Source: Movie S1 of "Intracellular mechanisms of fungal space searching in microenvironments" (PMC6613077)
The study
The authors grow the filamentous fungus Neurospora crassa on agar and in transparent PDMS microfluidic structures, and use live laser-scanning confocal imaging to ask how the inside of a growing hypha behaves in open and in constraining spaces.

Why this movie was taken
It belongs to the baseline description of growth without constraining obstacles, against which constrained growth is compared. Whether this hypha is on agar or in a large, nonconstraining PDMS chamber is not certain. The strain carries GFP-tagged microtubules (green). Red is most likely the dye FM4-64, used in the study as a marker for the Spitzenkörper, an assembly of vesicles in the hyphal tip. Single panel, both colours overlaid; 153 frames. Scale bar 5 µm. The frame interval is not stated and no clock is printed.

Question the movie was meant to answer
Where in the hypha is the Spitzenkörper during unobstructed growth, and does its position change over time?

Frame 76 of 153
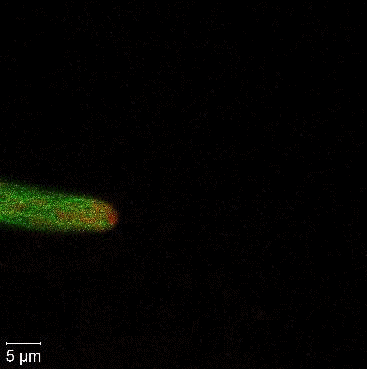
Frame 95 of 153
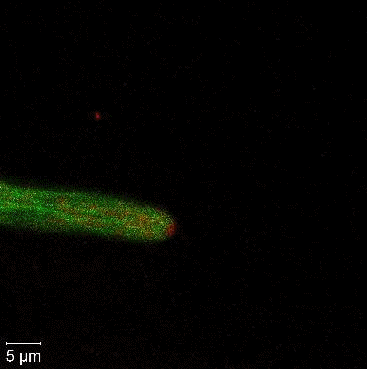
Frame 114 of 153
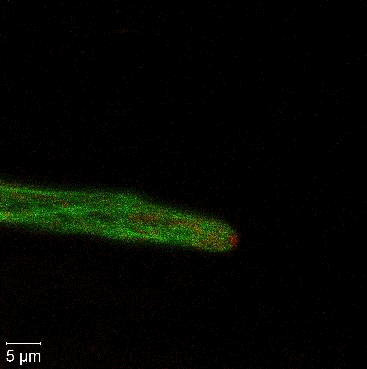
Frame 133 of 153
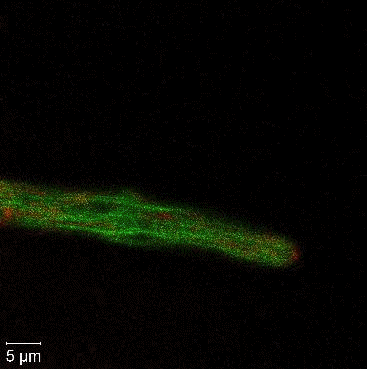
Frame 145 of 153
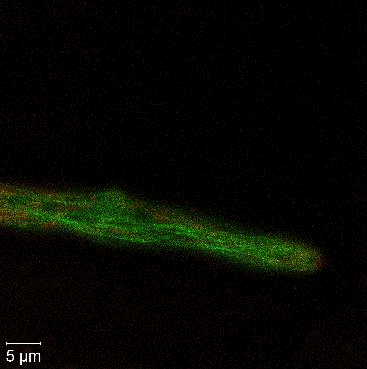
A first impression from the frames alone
The late shoulder lies where the tip was just after the Spitzenkörper briefly became diffuse. Seen: the shoulder becomes distinct around frames 106-110 and stays fixed in the field. The apex passed that place at roughly frames 80-84, shortly after the FM4-64 cap looked diffuse and the dome blunt (frame 76), and while the cap sat slightly toward the opposite flank (79-82). Inference: a brief disturbance or off-centre supply may have left a weaker wall patch on the under-supplied flank, which bulged under turgor about 25 frames later. That would make the shoulder a delayed record of Spitzenkörper behaviour. It is one coincidence, the offset is near measuring noise, and frame 76 could be a focus change.

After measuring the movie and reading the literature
Late side bulge; link to tip not shown
In one growing fungal thread, one side swelled about five minutes after the tip had passed that spot; the bulge is real, but this single case does not show that an earlier disturbance of the tip's vesicle cluster caused it.

This rests on one shoulder in one hypha. The test the causal claim needs, many hyphae with wall stain or a displaced Spitzenkörper, cannot be run here. The within-movie test went mostly against the claim.

What is seen. The hypha grows freely in a wide PDMS chamber. In its second half the upper flank forms a shoulder: 1.5-2 px above a local chord until frame 104, rising through 106-120, then 8-9 px (about 1.2 µm) at x=126-133, present in green and red separately. It starts before the background change at 124. The apex passed there at frame 80, so the swelling came about five minutes later, 12 µm behind the tip. The lower flank also bulges there by a few pixels, and much of the young shaft widens, though little at x=220-240 during a shorter follow-up. An early bend gives a different pattern, upper convex, lower concave, with a constant upper height, so this is a swelling, not only a bend.

What does not hold up. Frame 76 is blunt, but frame 64 is equally so and cap spread is matched elsewhere. A longer low in cap-to-subapex ratio (69-77) comes from more red behind a slowly fading cap, with a background rise that may contribute. The cap does sit about 0.3 µm off-centre. Yet of 13 overlapping sites with an offset of at least 2 px, only the two inside this shoulder stand above 5 px; early sites with offsets up to 3.2 px reach 0.7-2.3 px, although about four of the others were followed as long as 30 frames.

What counts against my reading. Local associations exist: ratio r=-0.74, detrended offset r=0.64, dome width rho 0.78. They amount to one slow hump against another, and raw offset (p=0.23) and dome width (p=0.30-0.36) fail a circular-shift test.

Explanation, inferred. A branch primordium that had not grown out, or lopsided late widening, are about equally likely. Fig. S11 shows a flank bump behind an intact tip becoming a branch, and N. crassa branches start as protuberances. But this bump gains no red cap, rises more slowly and never emerges before the movie ends.

Novelty. The nearest opened work is the source's own Fig. S11. The shoulder is not mentioned in what I opened, and no independent repeat was possible (S2 is the same hypha). What is left is an ordinary event with an unproven cause.

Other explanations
1. Delayed record of Spitzenkörper disturbance (first reader), about 4%. For: apex passage coincides within about 4 frames; local association with later outward movement, offset detrended r=0.64 (nominal p=0.01), cap ratio r=-0.74 raw and -0.75 detrended (nominal p<0.01); ratio rho -0.67 and dome width rho +0.78 over 26 overlapping sites. These count against my reading, but are one slow hump in one hypha, so p is overstated. Against: offset raw r=0.27, p=0.23; dome width circular-shift p=0.30-0.36. Of 13 overlapping sites with mean offset of at least 2 px, only the 2 adjacent sites inside this shoulder have heights above 5 px; early sites x=230-270 with offset 2.35-3.2 px have 0.7-2.3 px. Limit: only about four of the other eleven were followed as long as 30 frames.

2. Outer side of a bend, about 5% alone. For: the path turns from about 8-10 degrees (frames 80-90) to 12-16 (117-122). Against: the bend test above and late onset.

3. Focal-plane or threshold change, about 6%. For: single plane, changing background, and green signal fading late. Against: onset before the background jump, local, present in green and red separately.

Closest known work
PMC6613077 (source; passages and SI figures opened) is nearest: same strain and dye, Fig. S11 lateral bump becoming a branch; here the bump rises slowly and does not grow out in the movie. PMC12387980 (passages opened): N. crassa branches begin as lateral protuberances and a visible Spitzenkörper comes with faster elongation; no stalled bump and no earlier tip state. PMC7389182 (review, passages opened): wall behind the tip matures, and deformability is needed where subapical branches emerge. PMC12704382 (passages opened): Botrytis apical vesicle pattern tracks elongation rate, with no significant width or curvature difference; no later swelling followed. PMC8546852 and PMC8092280 were search results only. Left as new: at most the time course of one unreported, slow, non-emerging bulge.

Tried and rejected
Thresholds 0.25 and 0.4 show the late outward movement; the 0.55 printout was cut off after x=160. Offset against later movement over 26 overlapping sites: rho 0.01. Haze as the cause of ratio dips: rank correlation -0.38 late, 0.08 early; high-pass -0.23 and -0.09; weak, so not sufficient but not excluded as a contributor. Tip slowing: about 2.9-3.1 px per frame near x=130, ordinary. S2 as a replicate: same hypha. Bend alone: rejected by the flank-symmetry test.

